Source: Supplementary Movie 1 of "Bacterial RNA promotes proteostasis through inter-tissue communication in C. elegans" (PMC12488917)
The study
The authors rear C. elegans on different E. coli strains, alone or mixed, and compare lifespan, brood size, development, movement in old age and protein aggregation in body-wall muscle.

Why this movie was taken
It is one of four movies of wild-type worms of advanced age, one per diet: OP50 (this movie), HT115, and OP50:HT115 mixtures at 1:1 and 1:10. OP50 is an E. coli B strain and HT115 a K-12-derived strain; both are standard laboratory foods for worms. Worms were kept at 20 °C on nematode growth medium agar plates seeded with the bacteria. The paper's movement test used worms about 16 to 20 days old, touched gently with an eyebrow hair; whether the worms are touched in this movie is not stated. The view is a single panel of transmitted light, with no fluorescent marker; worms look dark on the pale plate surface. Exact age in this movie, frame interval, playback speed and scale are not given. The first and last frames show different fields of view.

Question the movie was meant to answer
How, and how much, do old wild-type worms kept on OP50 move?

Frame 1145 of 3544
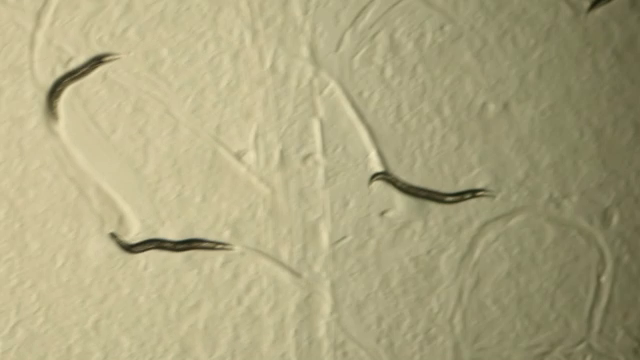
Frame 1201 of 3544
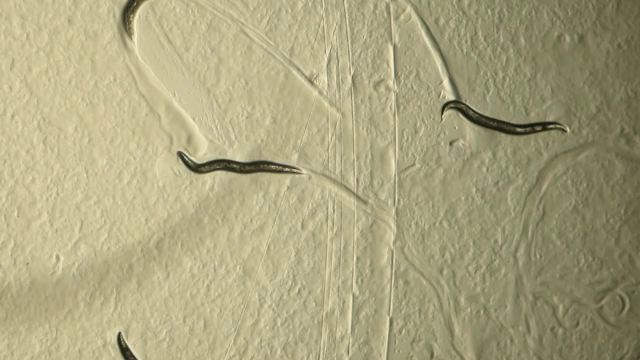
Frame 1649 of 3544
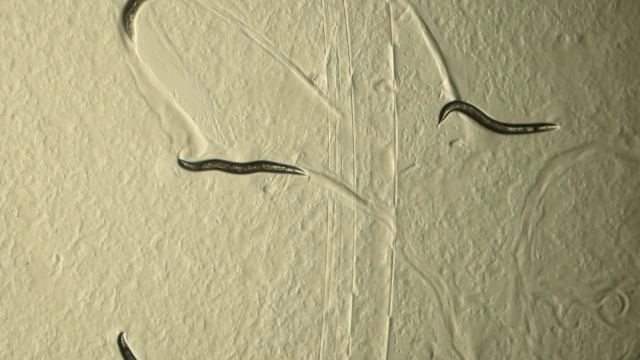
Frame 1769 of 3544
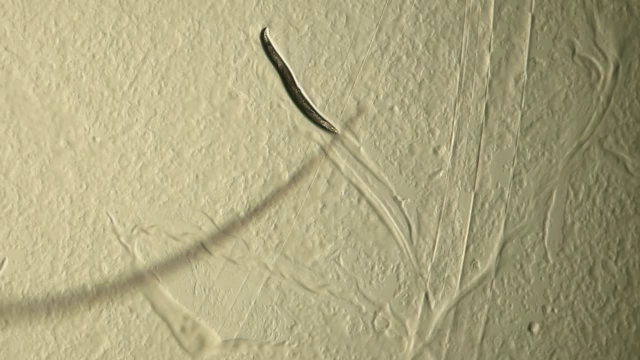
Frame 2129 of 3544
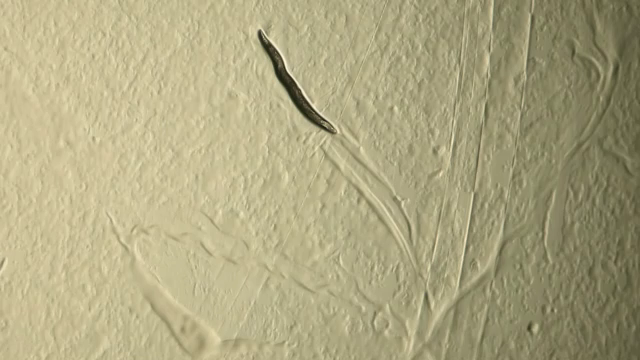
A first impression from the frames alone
Lawn marks fit the unresponsive worm being moved broadside, not crawling. In frames 2225-2473 two lawn edges run away from the strongly curved worm in roughly the same direction, one from near each end. They enclose a smooth patch that lacks the granular lawn texture and is several body widths across. A crawling nematode slides along its own track, so it should leave a groove about one body wide behind one end. A patch roughly as wide as the span between the worm's ends suggests the body was swept sideways by a tool, or possibly by liquid. My notes read these grooves as past crawling; this reading would remove that evidence of recent motility for the one worm that never clearly responded. Feeding, two separate trails or lawn handling could also make such a patch.

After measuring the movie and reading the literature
Smooth lawn patch is probably a handling scrape
A smooth, streaked strip of bacterial lawn beside an old worm is real, but it is only about a quarter as wide as the worm's span, so it is more likely a tool scrape from handling than a mark of that worm being swept sideways.

Two tests that would settle the cause, film of the plate before the movie and a filmed tool stroke, do not exist here. A third expectation, that all three smooth patches carry lengthwise streaks, came out against it: two of three do.

Old worms on this OP50 plate move little, so marks in the lawn tempt a viewer to read them as a record of movement. The first reader proposed that the smooth patch beside the strongly curved worm was made by its body being swept sideways.

The patch is real. It is far smoother than the lawn (texture 1.0-1.75 against 6.6-8.6), was found in nine of nine sampled frames of one field, and was there before the worm was touched. The proposed geometry fails. The worm spans about 83 px across the strip axis; the strip is 20-25 px wide, about two body widths. The groove near the other end diverges by 15 degrees, and the lawn between is granular. This assumes the worm kept its present posture; a bunched worm could clear less.

All three patches on this plate have lawn heaped at the lower-left and a clump near the lower-right, judged by eye. Two are strips about 20 px wide with streaks 7-16 degrees off the long axis; the third is broken into fragments with no lengthwise streaks. A narrow tool such as a transfer pick explains the two strips best and the third less well. Worms in the lifespan assay were moved every 2-3 days, and swiping a wire along agar to release a worm is described in print. The pick itself is inference. The eyebrow hair used on camera left only a small narrow mark. Dragging one end of a worm during handling, or crawling for some edges, remains possible: a trail seems to meet the left ridge.

None of the three other movies gave a clear match, but only five detected spots were viewed there and those lawns are covered with tracks.

What survives of the first reading is a caution about one worm: the marks near it are poor evidence of recent crawling. Its ends stayed within about 2 px after touch, though slight motion is not excluded. The paper's score rests on touch and excludes non-responders, so it is unaffected. The passages, figures and supplements checked do not mention the marks. This is most likely an ordinary handling artefact.

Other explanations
1) Whole curved worm swept broadside (the proposal): about 5%. For: the strip touches one end of the worm and its streaks run roughly along it. Against: strip a quarter of the span, edges 15 degrees apart, granular lawn between, and a similar strip (D) away from any lying worm. Limit: the width test assumes the worm held its present posture; a bunched worm could clear less. 2) One end of this or another worm dragged during handling: about 10%; the strip abuts the worm's lower end; still handling. 3) Crawling or feeding: about 8% for the smooth floor. For: a trail seems to pass the curved worm and meet the left ridge, and C lacks streaks. Against: straight streaks and heaped lawn in A and D. Trail-groove width could not be measured cleanly, so 'wider than a crawling groove' rests on body width. 4) Liquid, seeding defect or other: about 7%; streaks argue against it in A and D. Compression may exaggerate flatness but does not explain ridges.

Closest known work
PMC10321491 (WormPicker, opened, passages) is nearest: a thin platinum loop is swiped along the agar while the worm detaches. Same: a narrow wire stroke when placing worms. Differs: the passages read do not describe the scar left in a lawn, or old worms. PMC12973072 (Wormtrails, not opened; opening text only): trails drawn from video, not lawn grooves. PMC12488917 (source, opened): transfers and touch scoring, no lawn marks. What is left as new: only a caution about reading lawn marks on this one plate.

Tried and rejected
First texture threshold missed worms and patches; replaced. Gradient streak angles are pulled by oblique light; replaced by autocorrelation. Patch C was expected to show lengthwise streaks and did not. By-eye axes for C and D (48 and 27 degrees) were only transect settings; the detector gives D 16-17 and no single strip for C. Trail width in D failed because the window caught the worm. Skeleton widths were broken by bright gut; redone. The detector also marks track gaps and bare agar, so counts were not compared between diets. An earlier draft called nine frames of one field nine fields; corrected. The mosaic has seams; used for layout only. Crawling worms in Movies 3 and 4 viewed, grooves not measured. Only every 6th frame of the main movie was available.

